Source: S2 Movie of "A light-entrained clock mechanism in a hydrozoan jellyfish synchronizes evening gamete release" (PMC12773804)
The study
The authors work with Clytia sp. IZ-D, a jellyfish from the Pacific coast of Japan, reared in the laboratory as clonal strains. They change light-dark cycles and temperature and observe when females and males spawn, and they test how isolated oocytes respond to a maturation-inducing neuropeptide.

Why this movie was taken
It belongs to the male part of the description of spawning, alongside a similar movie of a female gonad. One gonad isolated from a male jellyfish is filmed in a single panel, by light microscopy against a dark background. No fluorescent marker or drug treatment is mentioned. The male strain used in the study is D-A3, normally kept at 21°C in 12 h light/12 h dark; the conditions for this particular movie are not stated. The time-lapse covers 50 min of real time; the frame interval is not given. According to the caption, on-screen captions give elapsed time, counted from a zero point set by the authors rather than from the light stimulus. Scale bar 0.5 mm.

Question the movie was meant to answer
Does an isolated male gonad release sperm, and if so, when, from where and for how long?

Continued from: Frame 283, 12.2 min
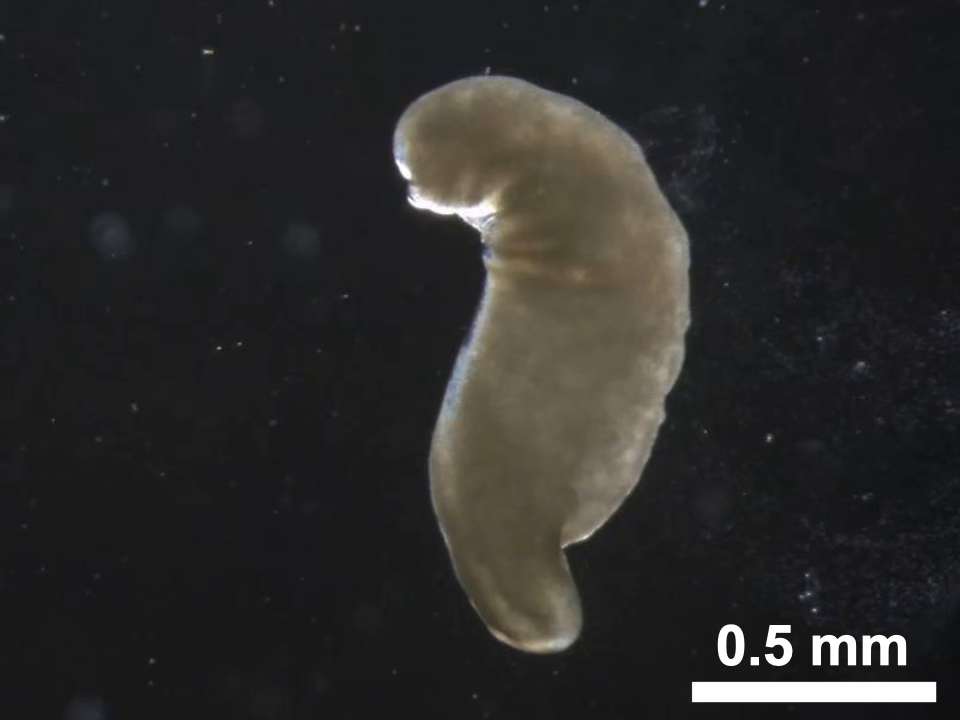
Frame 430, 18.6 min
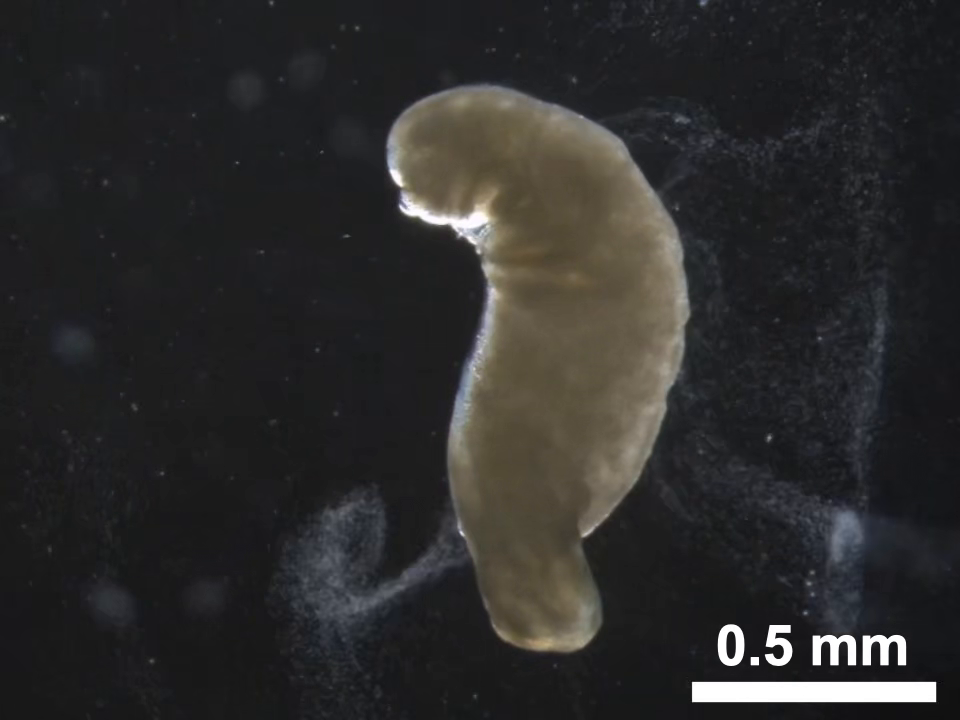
The testis has moved from weak, intermittent release to sustained shedding, now also from the wall opposite the convex flank. Near the base of the tapered end, a very faint, curved wisp leaves the concave-side wall from about 13.5 min and becomes a continuous strand by 14.5 min. It thickens by 16.5 min, curls at its far end by 17.5 min and spreads by 18.6 min, while its root stays at one site for about 5 min. This is the clearest localized outlet so far, probably a small gap in the ectoderm, though no pore is resolved; in hydrozoans, spawned gametes are known to leave by rupture of the gonad ectoderm (PMC5756024). The curl fits a steady stream meeting moving water.

Beyond the convex flank, a curtain of probable sperm gathers, becomes dense by 17.5 min, then partly disperses. By 18.6 min another band trails from the lower flank to a dense clump, and strands strengthen near the hooked end, suggesting several active sites.

The lower body narrows by about 40 µm, with its concave wall drawn inward. Gradual muscle contraction, loss of contents or rotation could explain this. The interior remains largely opaque, so much sperm probably remains.

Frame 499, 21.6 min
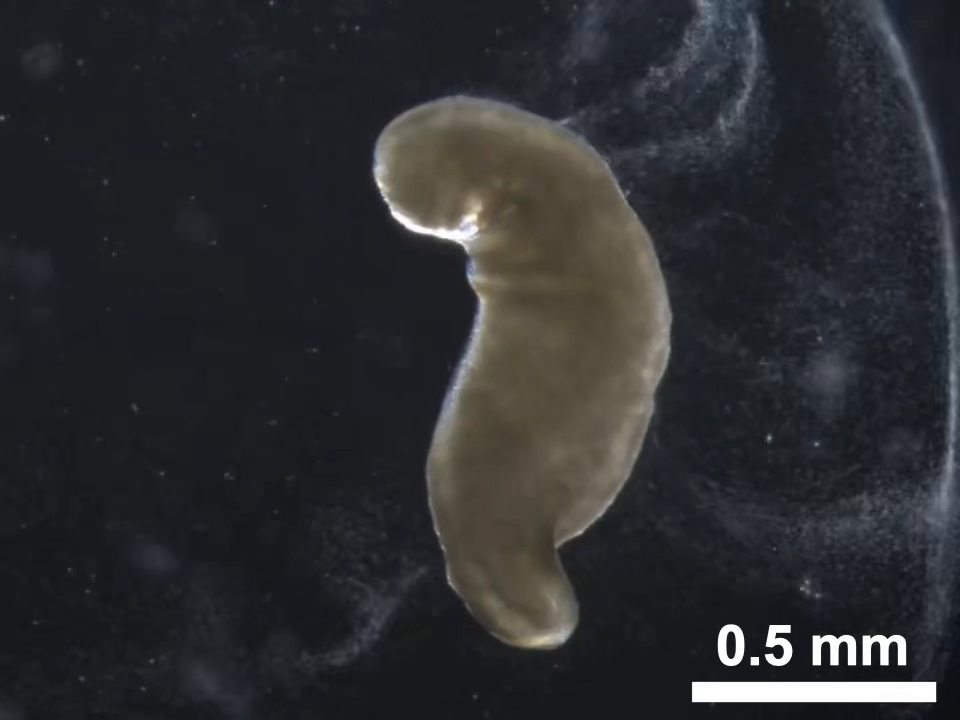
The testis continues releasing sperm around the authors' 20-min mark, but its main site of output seems to shift. The concave-side stream winds into a ring roughly 250 to 300 µm across by 19.6 min, as an eddy would wind a steady supply. From about 20 min its stem thins and the ring breaks up, leaving a faint wisp at the same part of the wall by 21.6 min. This outlet has persisted for about 8 min, and its supply is probably dwindling.

Output strengthens near the hooked end: several filaments fan out by 20.6 min, and at 21.6 min two meet the convex wall at separate points. Individual outlets therefore appear to rise and fall independently. A smooth arc far beyond this flank may be sperm gathered along a flow boundary, though an optical edge is possible.

The testis shortens by about 40 µm, moves toward its concave side, and its creases soften, so contraction and rotation are hard to separate. Its interior remains dense.

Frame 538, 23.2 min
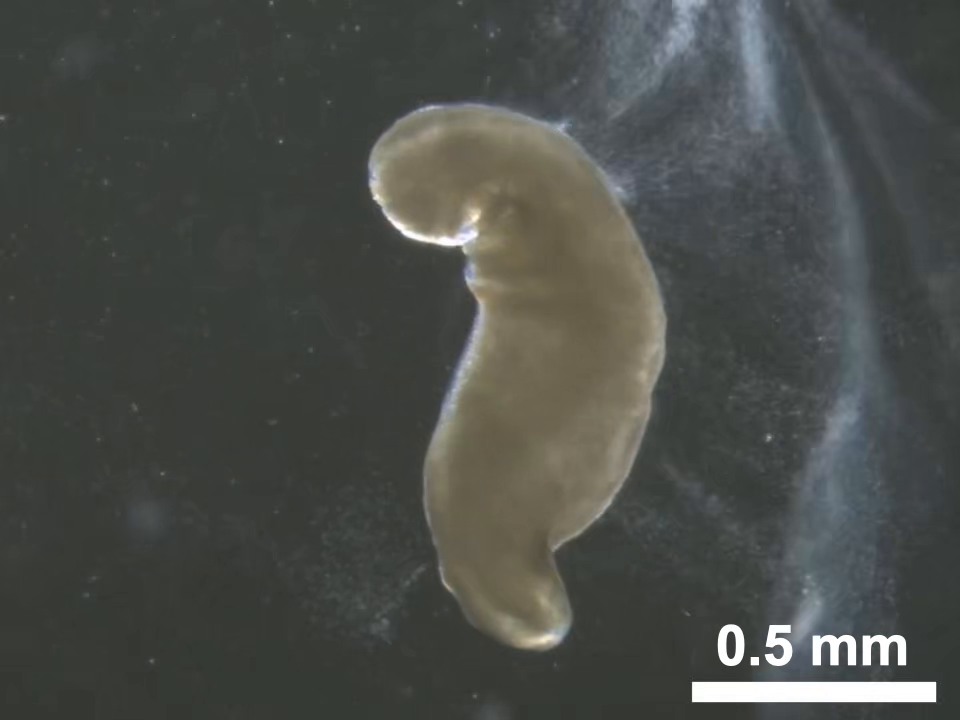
The testis keeps supplying sperm from its convex flank near the hooked end, and enough has probably accumulated that the surrounding water now carries dense sheets of it. Two tufts about 170 µm apart stay rooted on that wall while the filaments beyond them bend and merge; by 23.2 min the one farther from the tip opens into a granular fan. Their fixed roots support two separate outlets, though no pore is resolved.

Beyond the mid- and lower flank, a curved band sharpens by 22.4 min, blurs, then gives way to a long curtain nearly 0.4 mm from the wall. Such rapid reshaping fits flow folding stored and fresh sperm together; a brighter exposure exaggerates the haze. The smooth far arc vanishes within 15 s, which argues against a fixed optical edge.

The concave-side outlet dwindles further, leaving mostly loose grains beside the wall. The testis shifts by only about 10 µm and stays opaque, so release still requires no visible squeeze.

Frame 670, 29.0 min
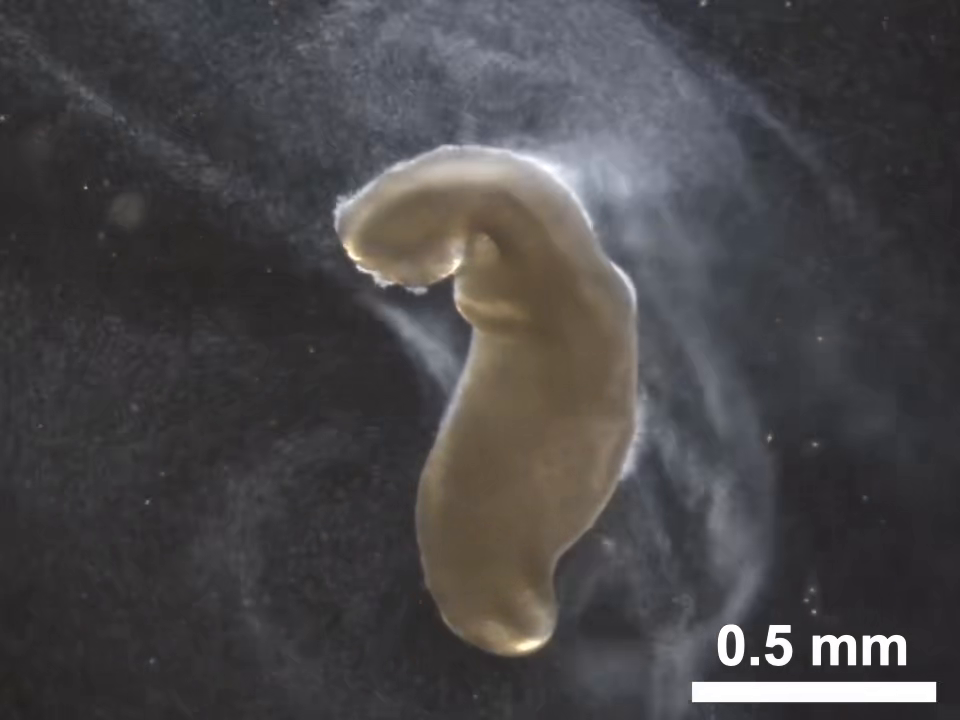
The testis has entered its heaviest release so far, and its hook changes shape as it does so. From about 24.5 min a dense plume rises from the convex wall near the hook, the site of the earlier tufts. At 26.0 to 26.1 min the current turns abruptly: within about 5 s the plume is swept across the hook and a fresh one starts at the same place. Seconds later a bright stream meets the concave wall just below the creases; it fades by 26.8 min, returns at 27.5 min and is visible again at 29.0 min. This is well away from the earlier concave-side outlet, so it is probably a new site that pulses. Strands also follow the lower convex flank past the lower pole, and a fuzzy tuft at 29.0 min suggests that wall feeds them. Currents spread the sperm into haze on both sides.

Within the hook, a paler band beneath the outer wall, already faintly present at the start of this interval, broadens and brightens after about 26 min. The adjoining flank narrows by about 60 µm to leave a step, and the organ shortens by roughly 90 µm. Sperm loss with muscle contraction around the emptied space would explain this, though tilt, and light scattered from the plume behind, could contribute. The tip's edge turns ragged, perhaps from clinging sperm clumps or disturbed ectoderm. My repeated view that release needs no visible shape change may hold only for the early, sparse phase. The lower body remains opaque.

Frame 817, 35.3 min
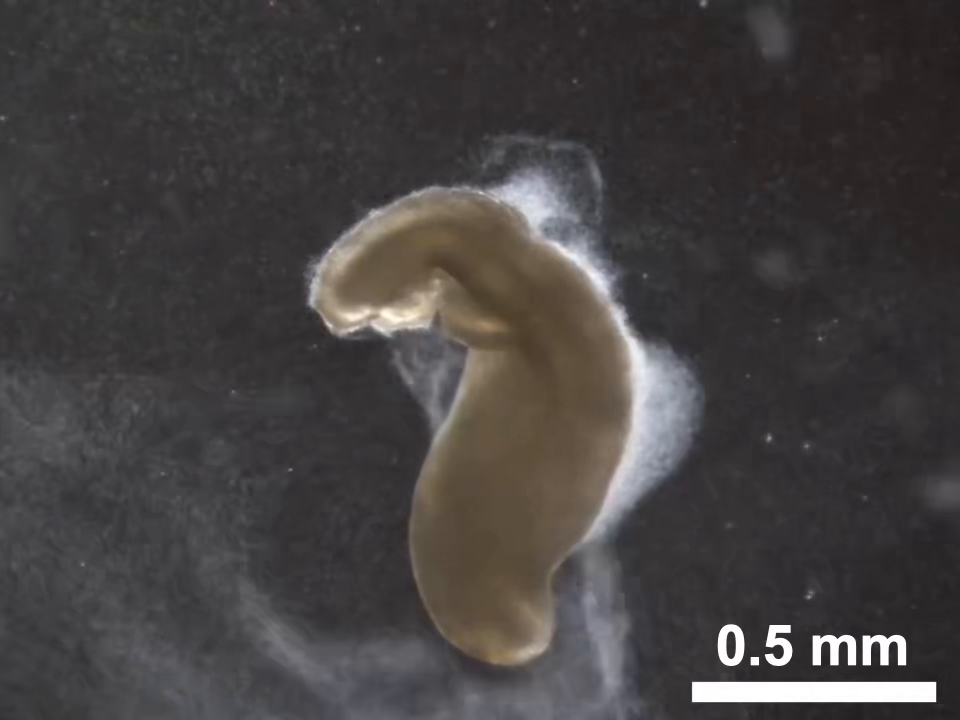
The testis is now shedding sperm along much of its convex flank, and dense sperm gathers against the wall instead of washing away at once. A compact plume near the hook, present by 30.0 min, stays in place inside a faint curved rim. The shoulder becomes ragged from about 31 min. A small mid-flank tuft at 32.0 min swells by 35.3 min into a mound roughly 0.4 mm long and 140 µm deep. Slow water, mucus or cohesive sperm could hold these masses; lifted ectoderm might form the rim, but it cannot be resolved. In *Clytia hemisphaerica* males lacking the receptor for the maturation-inducing peptide, sperm leave at ruptures of the gonad epithelium but stay concentrated at its surface (PMC7053711), so escape and dispersal can be separate steps.

The newer concave-side outlet sends out a broad bright stream at 30.0 min and further puffs until about 32 min, then only wisps, while a dense strand from the lower convex flank trails past the lower pole. The water beyond the convex flank clears even as the mound grows, so distant haze is a poor measure of output.

The organ shortens by another 40 µm or so, reaching its shortest at about 34 min, and the step in its flank smooths out, consistent with sperm loss plus muscle contraction, though tilt could contribute. The hook's pale band fades, weakening it as evidence of emptying, and the lower body remains opaque.

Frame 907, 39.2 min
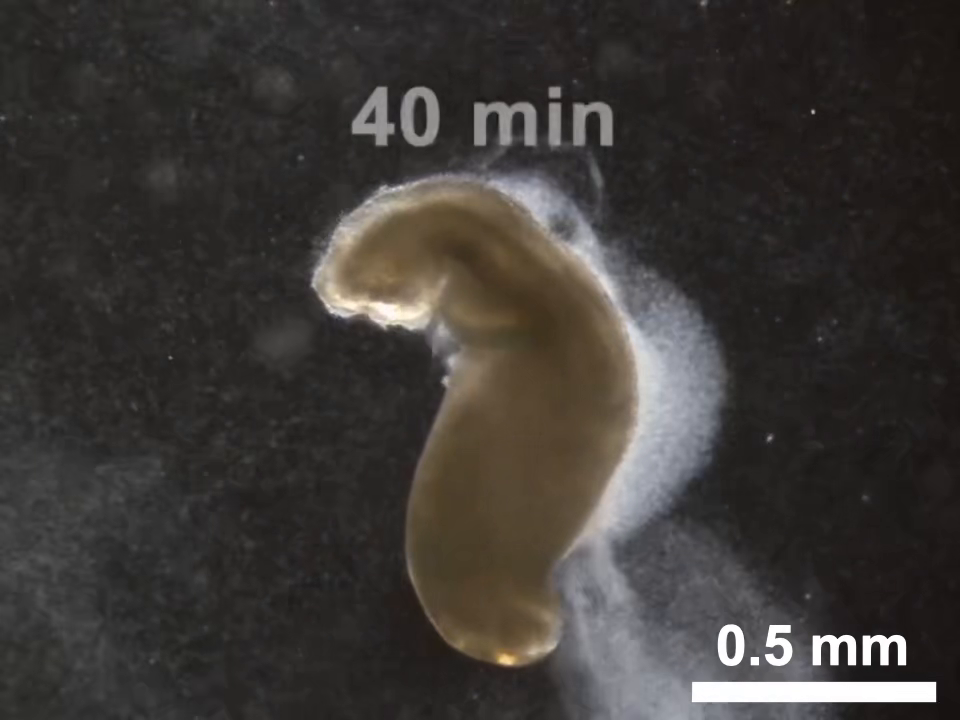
The testis keeps shedding sperm at around the authors' 40-min mark, now mostly through the middle of its convex flank. The mound there deepens from about 150 to 190 µm by 37.3 min, then hardly grows, and creeps along the wall toward the hook. Its edge advances no more than about 20 µm per minute, far slower than freely swimming sperm would be expected to spread, so mucus, cohesion or weak motility probably holds it together. Its grainier outer part may be loosening as fresh sperm push in from below. From its lower end, strands thicken into a dense stream by 38.6 min, then fan out past the lower pole, so current drains the mound while supply probably continues.

Other sites decline. The newer concave-side outlet dwindles to a few clumps, and the plume near the hook thins and opens a gap. The curved rim there persists for several minutes, favouring mucus or a tissue sheet over a passing flow structure.

The organ stops shortening and, from about 37 min, begins to lengthen, by roughly 35 µm, as if its muscle were relaxing. Over the same minutes the hook turns paler relative to the lower body. Sperm loss would do this, and so would thinning of the hook as it unbends. The lower body remains opaque, so much sperm may still be inside.

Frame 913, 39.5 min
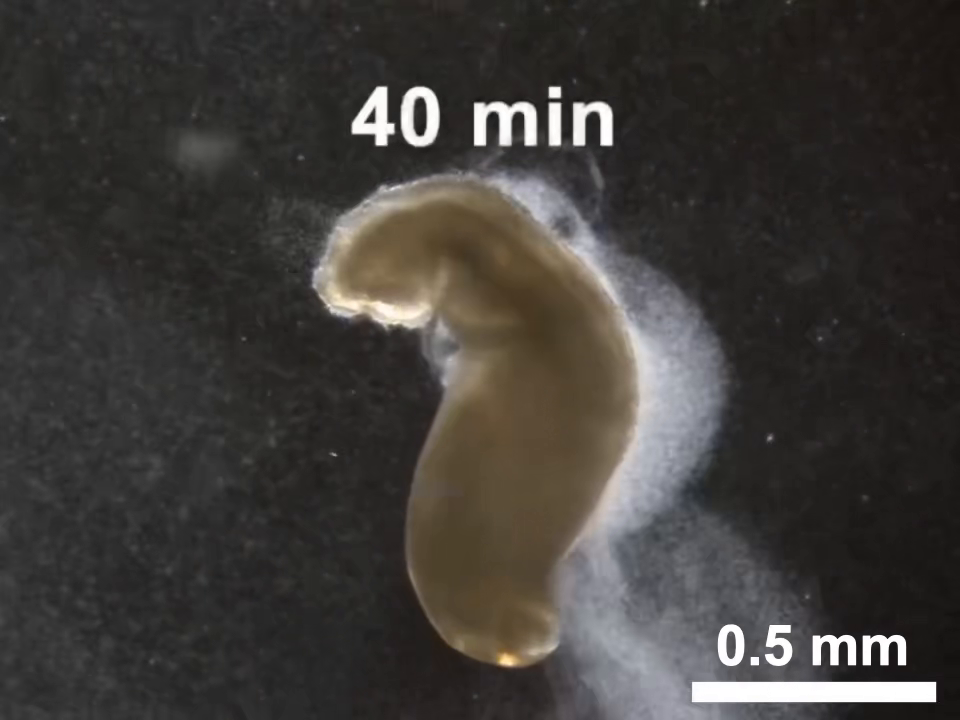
The testis probably lets out a small puff of sperm from the outer edge of the hook's tip, a part that had shown no clear outlet until now. A faint patch appears beside this ragged edge and, within about 6 s, gives way to a fan of fine grains reaching roughly 150 µm from the wall. Its contact with the tissue supports local release, but the soft particles nearby drift outward at up to about 20 µm/s, so current could instead have stripped off sperm already clinging to the edge.

The newer concave-side site also revives slightly: its clumps extend a thin wisp that curls into a small loop against the wall. My last note's decline there may have been another pause between pulses.

On the convex flank, the mound and its draining stream change little. The testis keeps its outline and creases, so neither puff needs a visible squeeze.

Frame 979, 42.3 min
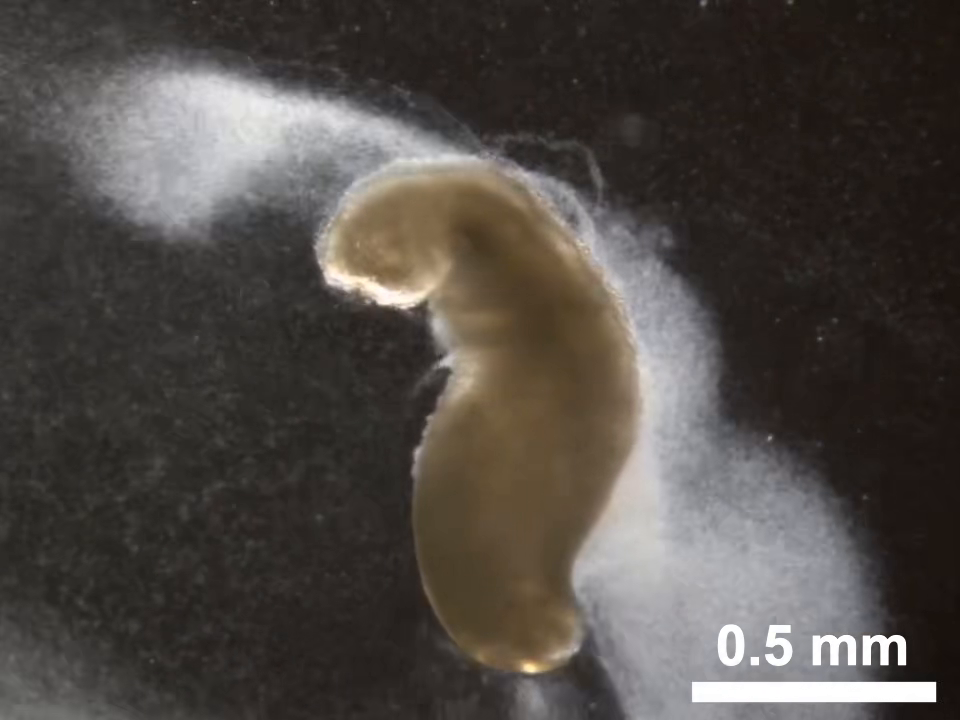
The testis probably fires its strongest single burst so far, from the crown of the hook. The weak puff at the hook's tip continues for about two minutes as thin veils of grains. Then, by 41.8 min, dense sperm abut the crown, and within the next 30 s they form a plume roughly 0.7 mm long, still tapering back to that wall. Its front moves at about 20 µm/s, similar to the particle drift, so current probably carries what the tissue releases. Some of this sperm may come from the older plume at the shoulder, which thins meanwhile, but that loss looks too small to supply all of it.

The mid-flank mound loses its smooth edge as a broader cloud thickens beside the lower flank, so stored sperm are probably dispersing while supply continues. On the opposite side, the concave wall of the lower body, smooth until now, turns beaded from about 41.5 min, perhaps where sperm reach new gaps or the ectoderm lifts.

The organ lengthens by about 30 µm, which argues against an overall shortening squeeze; local contraction or slight unbending remains possible. The hook continues to pale relative to the lower body, and did so before the burst as well as during it, so it had probably been losing contents or thinning already. The lower body stays opaque.

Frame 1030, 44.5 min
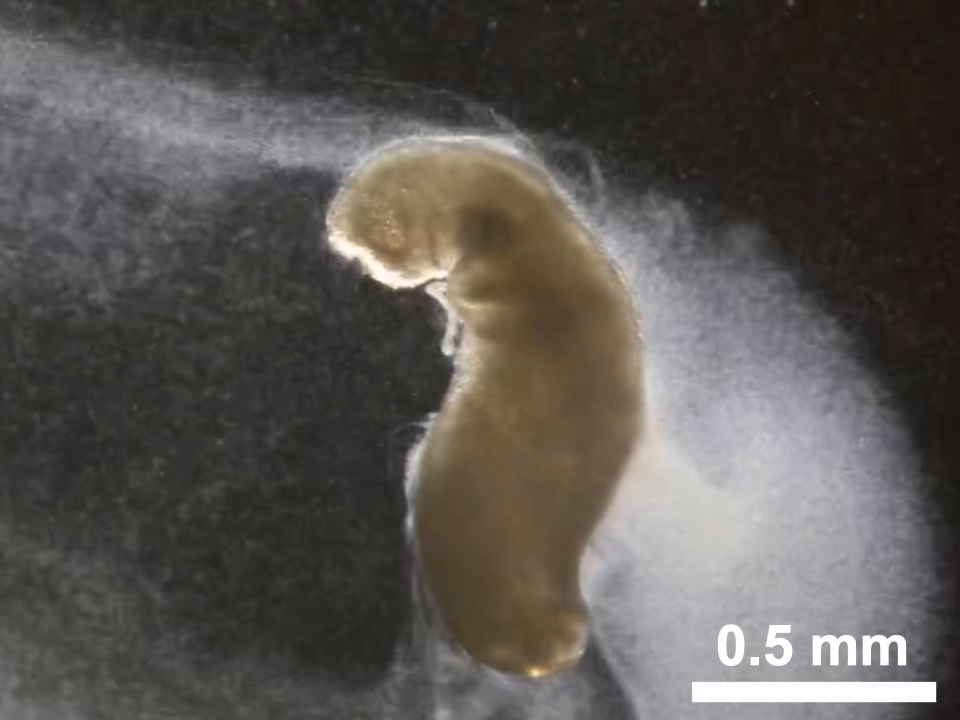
The testis shifts its strongest output from the hook's crown back to the lower convex flank, and opens a further site on its concave wall. The crown's dense burst loses contact with the wall by about 42.7 min and mixes into haze. A fainter supply follows, arching away from 43.1 min and thinning to a narrow stream by 44.5 min, so this site weakens but does not stop.

On the lower flank, a compact lobe swells against the wall inside the existing cloud by 43.5 min, enlarges, then becomes a tapering, dissolving stream by 44.2 min. This fits a pulse of fresh sperm pushing into older ones. The surrounding cloud's upper edge spreads roughly 300 µm, filling the gap between its lobes, probably through added volume, flow and perhaps swimming. The beaded concave wall of the lower body thickens into a bright ridge by 43.6 min, and thin veils trail from it along the tissue to the lower pole, so sperm probably leave there too, unless lifted ectoderm makes the ridge.

Under the hook, a strand coils by 44.2 min and then extends along the concave wall; its coherence suggests mucus-bound sperm or loose tissue. The organ lengthens by another 50 µm or so, again not an overall squeeze. The hook stays pale and a dark patch at its neck sharpens, perhaps from emptying or unbending, while the lower body remains opaque.

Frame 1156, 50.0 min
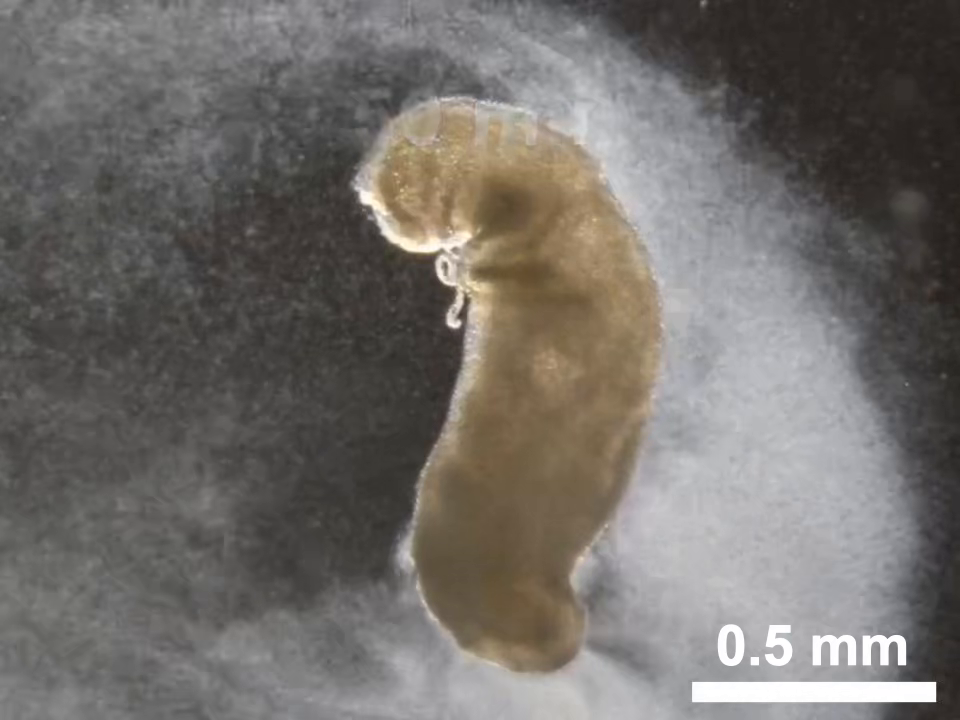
The testis seems to be winding down its visible release as the authors' clock reaches 50 min, with much sperm still in the water. The lower-flank pulse keeps a dense core until about 45.5 min, then blends into an even cloud. A last bright sheet along the shoulder by 46.4 min is probably fresh output or sperm swept along the wall. By 47.3 min the crown is clear of its stream, the concave wall has lost most of its bright ridge, and the cloud beyond the convex flank stops brightening and slowly fades, as expected when mixing outpaces supply. Dense haze persists at the lower pole, so continued release there cannot be excluded.

The organ lengthens by about 75 µm, back to nearly its original length, and a crease at the neck deepens. The hook was already pale, and now the middle of the body also turns paler and mottled relative to the lower body. Brighter exposure lifts the whole organ, but the lower body stays the darkest part, so sperm loss that has advanced from the hook toward the middle is likely; unbending could also add to it. The strand under the hook keeps a sharp loop for several minutes, favouring loose tissue or mucus over flowing sperm.

The isolated testis thus probably sheds through several intermittent sites for most of the recording, without needing the rest of the animal.

